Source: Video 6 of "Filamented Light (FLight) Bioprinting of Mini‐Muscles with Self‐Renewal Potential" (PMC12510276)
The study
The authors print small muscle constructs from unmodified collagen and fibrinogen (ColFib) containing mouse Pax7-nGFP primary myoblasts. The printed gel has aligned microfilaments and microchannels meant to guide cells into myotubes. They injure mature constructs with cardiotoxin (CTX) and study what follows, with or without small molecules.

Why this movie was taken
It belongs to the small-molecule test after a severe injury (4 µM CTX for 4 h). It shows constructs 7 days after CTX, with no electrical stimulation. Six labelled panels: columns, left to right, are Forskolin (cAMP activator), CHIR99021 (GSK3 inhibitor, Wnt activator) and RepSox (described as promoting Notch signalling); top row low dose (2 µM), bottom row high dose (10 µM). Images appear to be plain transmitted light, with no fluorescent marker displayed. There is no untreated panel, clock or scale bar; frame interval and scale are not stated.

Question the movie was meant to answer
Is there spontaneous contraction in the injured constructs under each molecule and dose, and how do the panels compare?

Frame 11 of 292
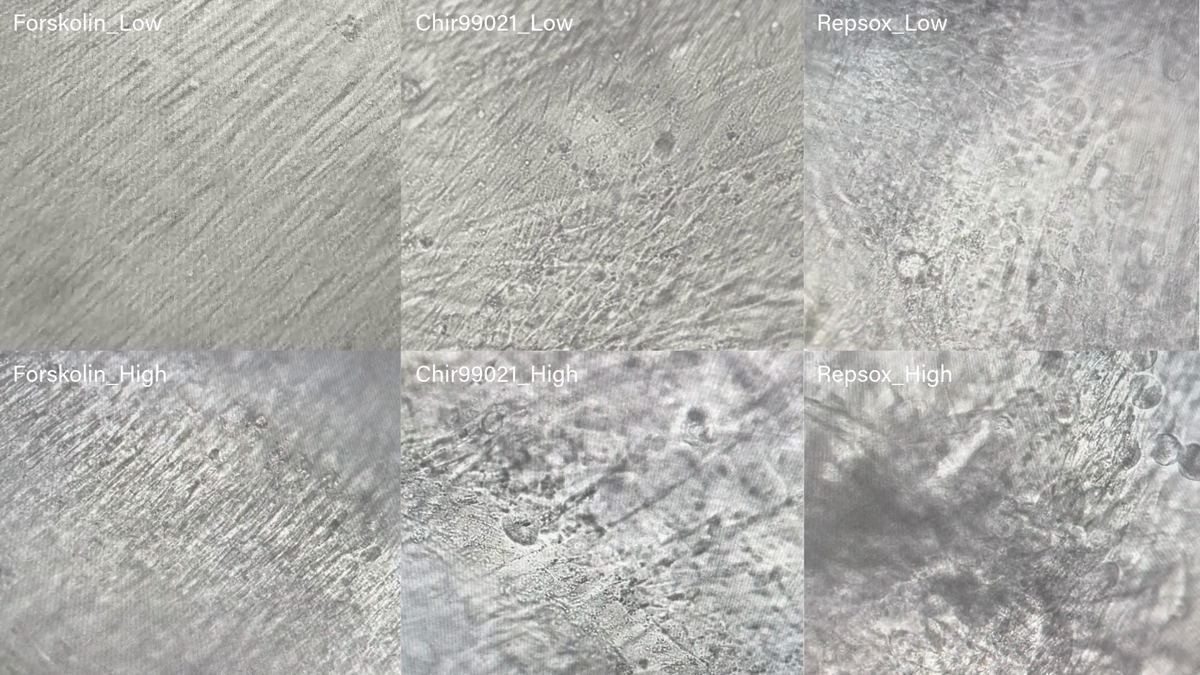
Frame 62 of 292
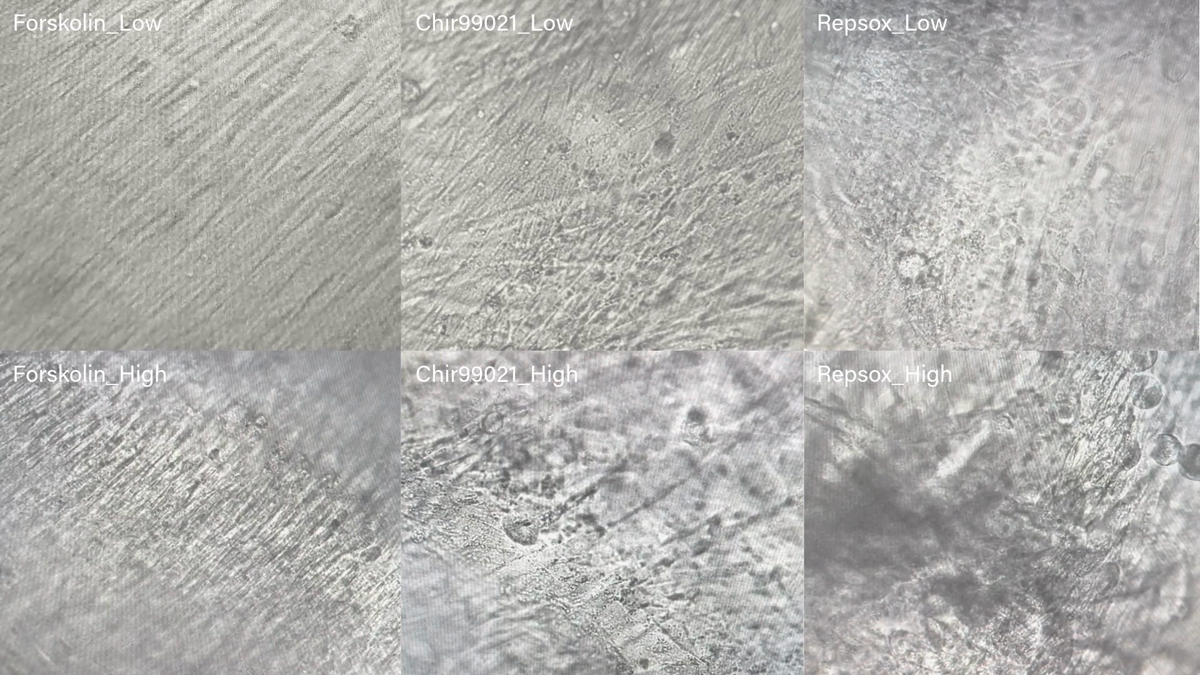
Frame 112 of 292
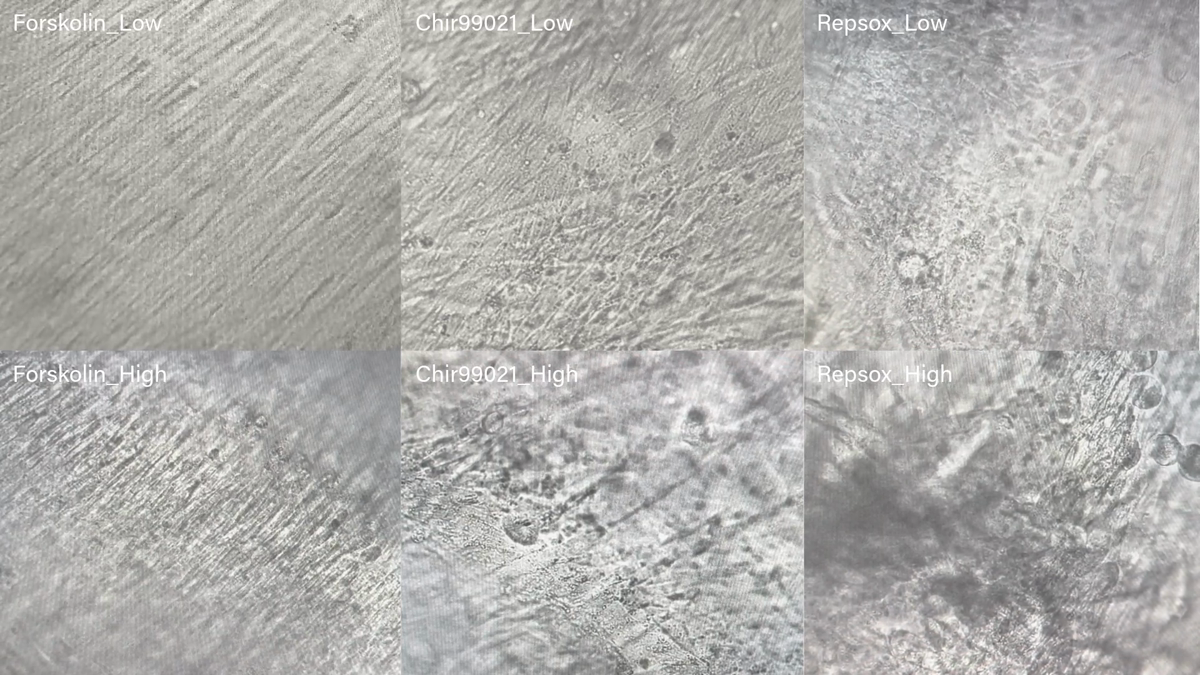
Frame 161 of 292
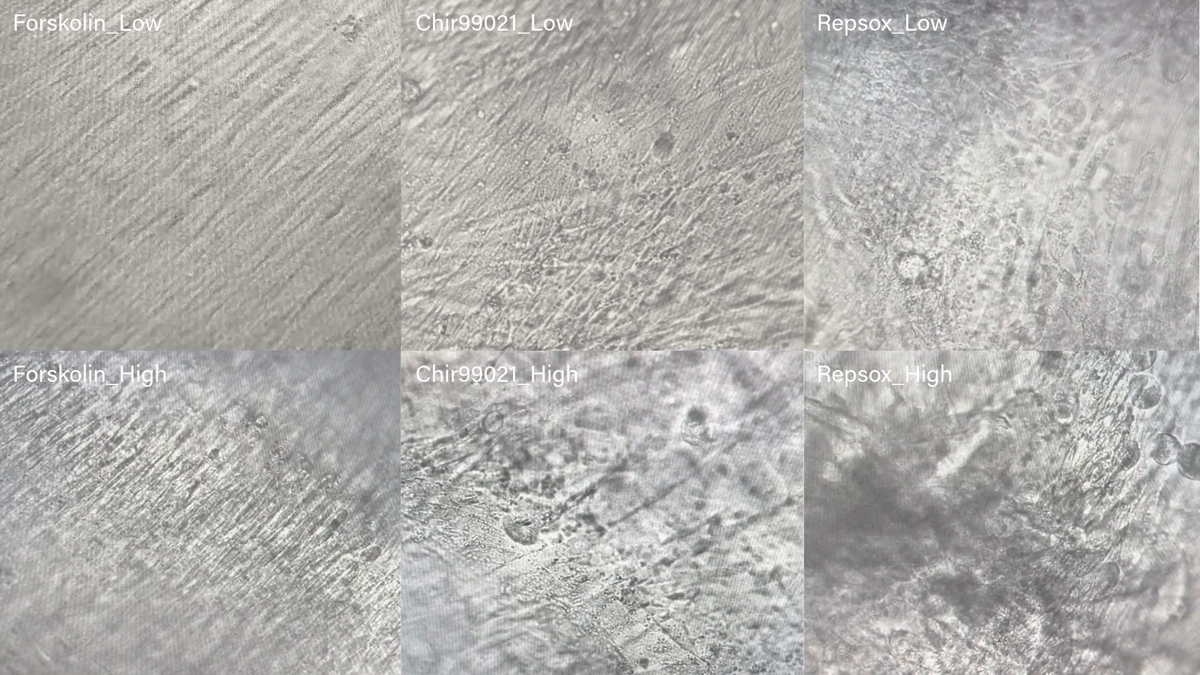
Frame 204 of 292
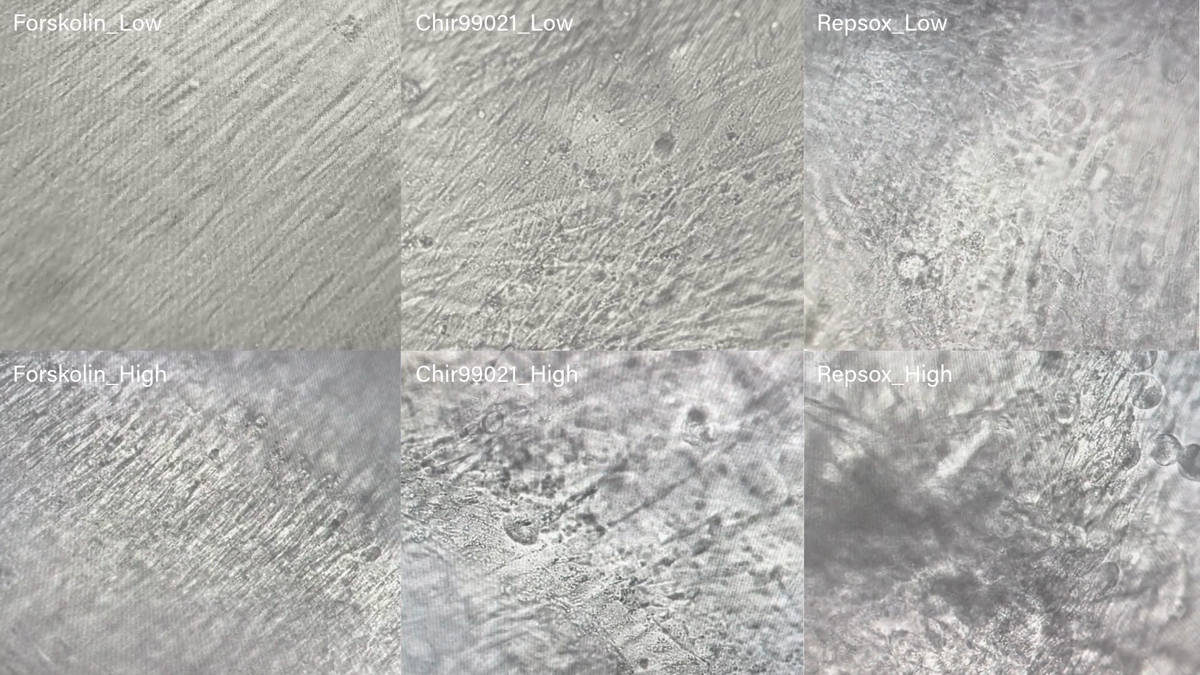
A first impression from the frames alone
The two beating groups may alternate between brief locking and beat slips, which suggests weak coupling rather than free-running independence. Beat counts and timings show more than slow drift. The groups coincide near frame 10. The fan then loses about one beat, trails the margin by a steady one to three frames from about frame 70 to 112, loses another beat, stays within one frame from about 183 to 236, and loses a third before coinciding near 288. The fan's mean period is about 11.5 frames against about 10.3 for the margin, so free running should add roughly a frame of lag per beat, or five to six frames over the 183-236 stretch. Within one frame was seen instead, so the fan must have sped up to near the margin's period. This pattern is typical of weakly coupled oscillators near the edge of entrainment. Stretch carried through the gel, an electrical bridge or a shared slow modulator could each do it, and so could chance irregularity of the fan. Notes 5 to 8 stressed independence; this revises that reading.

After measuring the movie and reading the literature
Two beating muscle patches drift, not lock
Two patches of regenerating muscle in one RepSox-treated gel twitch at slightly different rates, and the moments when they seem to lock are no longer than chance gives, so this one clip does not show that either patch times the other.

The tests that would prove coupling (cutting the gel, tugging one group, blocking gap junctions, calcium imaging) cannot be run on this file. The timing tests that can be run came out against locking.

In one high-RepSox construct after severe cardiotoxin injury, a margin beats 28 times and a fan across the opaque mass 25 times in 292 frames, with mean intervals of 10.27 and 11.54 frames. The reader's counts, rates and three lost beats are right, and timing is good to about 0.17 frame. The same index gives perfect locking for two windows within one group.

At frames 70-112 the lag is within the reader's one to three frames but grows at each of four beats, 0.8 to 2.7. At 183-236 four of six beats fall within about one frame, while the lag drifts from -1.1 to +1.6. The fan does speed up there. Over the movie phase advances in 23 of 24 steps, though unevenly.

An irregular rhythm does this alone. Shuffling the fan's intervals gives plateaus as long (5 beats observed, median 5), runs about as long (p 0.15-0.23), equal phase concentration (p about 0.64) and equal unevenness (p 0.37). The fan's next interval does not significantly depend on the margin's phase, nor the reverse. This meets the reader's second refutation criterion, not the first. In a simple model the phase-response test would detect coupling at the entrainment edge in 96% of runs, but coupling about half as strong in only 22%. So the proposed regime is disfavoured; weaker influence stays open.

A third rhythm of 46 beats, about 6.3 frames, runs along the lower right corner and lower edge. Raw, it looked tied to the margin (p 0.0007-0.002). After removing margin crosstalk the tie disappears (R 0.00). Two results lean the other way: slow rate changes correlate between margin and corner (0.63, p 0.024 uncorrected) and, not significantly, between margin and fan (about 0.5). A shared slow influence, or uneven playback, is possible; neither is beat-to-beat coupling.

No other movie opened offers a second pair of steady rhythms to test. Figures 4-6 and S13-S15 show single traces or no timing. Mechanical synchronisation of separated beating bodies is known for cardiac spheroids. What is left is descriptive: several independent-looking beat rates in one regenerating gel, cause untested.

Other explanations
1. Weak mechanical or electrical coupling near entrainment (the reader's): for, slow phase passage at 183-214 and uneven phase steps; against, every locking and phase-response test null, with 96% modelled power at the edge. About 5%. Coupling well below the edge: about 5-10%, not testable with 24 fan intervals.
2. Shared slow modulator (medium, temperature, or uneven playback): for, slow interval correlation margin-corner 0.63, p 0.024 uncorrected, and fan-margin about 0.5; against, fan-margin p 0.08-0.15 and corner-fan only 0.23, p 0.28. About 20%, and it can coexist with the leading account. Original frame times would be needed to separate playback from biology.
3. Looped or spliced clip: no exact repeat in this panel; the same measure finds an exact 392-frame loop in S1. Unlikely.
4. Tracking error or crosstalk: small for margin and fan (0.14-0.17 frame; R 1.0 within each group). It did produce a false-looking tie for the third rhythm.

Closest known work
PMC8313529 (opened, passages) is nearest: pairs of separated cardiac spheroids synchronise through a shared mechanical probe, with regular and irregular episodes and arrest. Same idea; differs in being cardiac, compressed and with synchrony shown. PMC5095645 (opened, passages): rat myotubes on electrodes; electrical independence expected for mature myotubes, yet near-synchronous or propagating bursts early in culture. PMC7411013 (opened, passages): aligned contractile C2C12 on soft gelatin; no group timing in passages returned. PMC12510276 is the source. What is left as new: only a description of at least three separate beat rates in one regenerating gel, not a coupling result.

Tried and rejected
Phase-locking index, dwell, plateau, slowest drift and deviation from even advance against shuffled (and, for the first three, rotated/reversed and AR(1)) surrogates: all null. Phase response both ways: null. Slow interval correlation: fan-margin 0.48-0.52, p 0.08-0.15; margin-corner 0.63, p 0.024 uncorrected; corner-fan 0.23. Third rhythm tied to margin (p 0.0007-0.002 raw): lost after crosstalk correction; 3:5, 2:3 and 5:8 locking null. Loop: none in this panel. Other panels: no shared beat seen in leading components. Cannot be run on this file: calcium imaging, cutting the gel, a mechanical tug, gap-junction block, true frame times. Six literature searches gave no report of weakly coupled myotube groups.

